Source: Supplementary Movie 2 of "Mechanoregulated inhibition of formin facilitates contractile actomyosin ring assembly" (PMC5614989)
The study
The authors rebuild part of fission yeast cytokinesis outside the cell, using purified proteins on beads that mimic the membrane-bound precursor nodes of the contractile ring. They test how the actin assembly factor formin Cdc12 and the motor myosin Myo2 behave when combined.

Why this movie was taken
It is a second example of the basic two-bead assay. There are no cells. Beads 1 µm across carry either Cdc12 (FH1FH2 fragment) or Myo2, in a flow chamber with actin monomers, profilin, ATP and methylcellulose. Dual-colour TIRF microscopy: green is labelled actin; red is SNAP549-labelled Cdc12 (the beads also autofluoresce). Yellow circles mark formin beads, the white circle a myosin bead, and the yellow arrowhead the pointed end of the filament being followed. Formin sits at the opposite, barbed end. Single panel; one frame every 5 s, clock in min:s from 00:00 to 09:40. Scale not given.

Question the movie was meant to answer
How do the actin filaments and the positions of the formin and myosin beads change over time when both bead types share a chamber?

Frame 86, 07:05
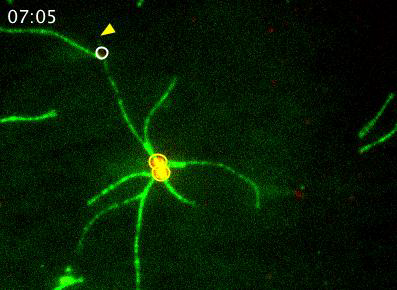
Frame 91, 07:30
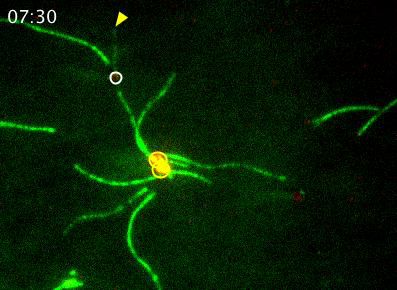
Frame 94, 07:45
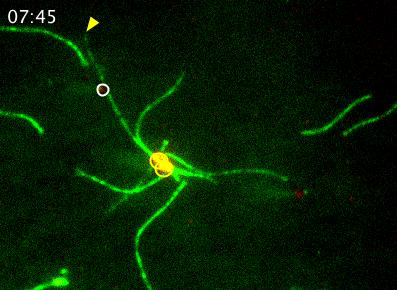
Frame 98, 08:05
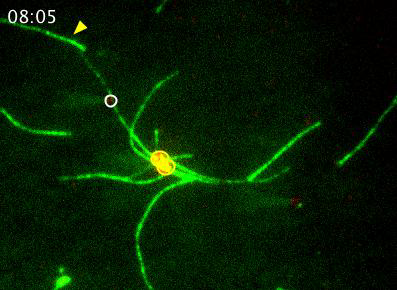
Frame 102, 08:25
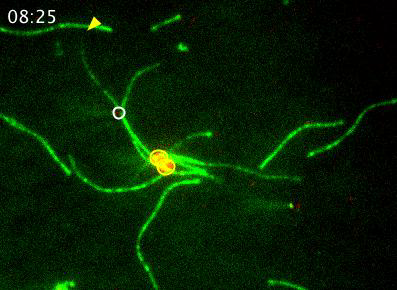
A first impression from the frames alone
The captured filament stops growing and shows no catch-up growth when it goes slack. The tracked filament grew steadily before capture. From 07:05 to 09:40 it gains no measurable length, while the uncaptured sideways filament nearly doubles. Slowing of Cdc12 by Myo2 pull is probably the study's main point. The extra puzzle is that the link is visibly slack at times: S-shaped at 07:55, and bowed with the strands apart at 08:35-08:45. If only instantaneous tension slowed Cdc12, some growth should return in those windows. Brief slack may be too short to measure. Otherwise the formin may stay in a slow state after pulling, or myosin binding, filament torsion or bead crowding may matter as well as tension.

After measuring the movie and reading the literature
Captured filament keeps growing, but more slowly
In this one event the actin filament grabbed by the myosin bead does not stop growing: marks along it keep moving away from the formin at roughly half the earlier speed, and it only looks stopped because its far tip fades or is hidden.

Two tests the finding needs could not be made here: whether growth returns when the link goes slack, and whether pull is the cause. What can be tested is whether growth stopped, in one event.

A formin adds actin at the end it holds, so every mark already in the filament must move away from the bead as it grows. This measures growth without the far tip, which is the weak point of the original observation.

Tracing the visible filament reproduces the first reader's flat length after capture (0.031±0.027 px/s, against 0.278 before). But the marks keep travelling outward. On 2 of 2 reliable landmarks the rate falls from 0.28-0.29 px/s to 0.16 with a fixed anchor, or 0.13 when the anchor follows the formin beads: roughly 0.45-0.6 of the earlier rate. The measures disagree because the tip is lost from frame 104: its distance to a landmark drops from about 48 to 32 px, while landmark spacing hardly changes. The old end dims and a bright filament lies across it; a broken-off piece cannot be ruled out.

Several results limit this. The bend comes at frames 89-93, after the tip meets the bead, and landmarks disagree in frames 82-92. Both neighbours grow faster over frames 86-117, but the sideways one was as slow as the captured filament in frames 86-100 before speeding up. The contrast with it is therefore clear only late.

The slack puzzle largely dissolves. Straight-line distance over contour stays 0.95-0.99, including the S-shape near frame 96. The 'strands apart' at frames 104-105 are mainly two different filaments. Full-speed growth over 10 s would add about 1.0 px, and noise is 0.93 px.

The paper already contains this. Supplementary Fig. 1c plots this event as 11.4 falling to 4.4 subunits/s, still rising. Fig. 6 plots rate against slack for 19 Cdc12 events and concludes that inhibition does not need a straight filament. Fig. 1 shows recovery on release, Fig. 2 no slowing with inactive myosin, Fig. 5 no significant slowing when Cdc12 is held by FH2. In Movie 3 I also find the loop lengthening. I could not measure slowing in Movie 1.

Account kept: slowed, not stopped (about 95%, seen). Myosin pull as cause (about 85%) is inferred from the paper's controls. New content is limited to a tip-free confirmation of one published event.

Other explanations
(a) Complete arrest: rejected for this event. SEEN: flow of 0.13-0.16 px/s in frames 86-117 under both anchors. About 2%.
(b) Lasting slow state after pulling: untested here. Against: the paper reports recovery after dissociation, 2.8 to 10.3 subs/s, n=11, and no significant difference from Search after dissociation for surface-held Cdc12. A memory of a few seconds is not excluded. About 4%.
(c) Torsion: untested here. The paper raises it; Cdc12 anchored by FH2 is not significantly slowed; mDia1 senses torque. About 4% as main cause.
(d) Local crowding, monomer depletion or general drift in growth: against, 2 of 2 neighbours grow faster over frames 86-117; for, the sideways filament was as slow in 86-100. About 5%.
(e) Slowing wholly a tracing artefact of hidden length, as reviewer 1 feared for Fig. 1d: tip-free speckle flow still slows, so rejected as a full account; anchor placement still shifts the size of the effect. About 2%.
(f) Myosin bead contact or bundling rather than pull: not separated here; the paper's NEM data argue against binding alone. About 3%.
Separately, real loss of a pointed-end piece near frames 103-104 instead of fading or overlap cannot be excluded.

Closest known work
PMC5614989 (opened; the source): same movie, same slowing, and the slack question answered with 19 Cdc12 events. Left as new: only a tip-free speckle measurement of one event, which agrees. PMC5698482 (opened, passages): mDia1 is sped up by force when torsionally free; different formin, opposite sign. PMC5969902 (opened, passages): tension and mDia1/mDia2 processivity; cites the source; no Cdc12 slack test in the passages read. PMC6056239 (abstract only, not opened): simulations of FH2 gating including Cdc12. Searches found no other Cdc12 pull-and-release study.

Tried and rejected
Tip-to-formin contour: misleading after frame 103. Whole-profile alignment: result depended on the starting drift (0.05, 0.17 or 0.30 px/s for 0, 0.15 or 0.30; best median correlation 0.78 for 0.15), so single landmarks were used. Landmark 43 was unreliable before capture; landmark 40 (0.406 px/s, late) ran into bead glow; both left out of the ratio, as was landmark 61 (0.199, only from frame 104). Automatic formin circles failed in glare; fixed anchor then checked with the red centroid. My first claim that this event is inhibited less than published was dropped after that check. Rate against slack: underpowered. Movie 1 tracing: abandoned for crowding.

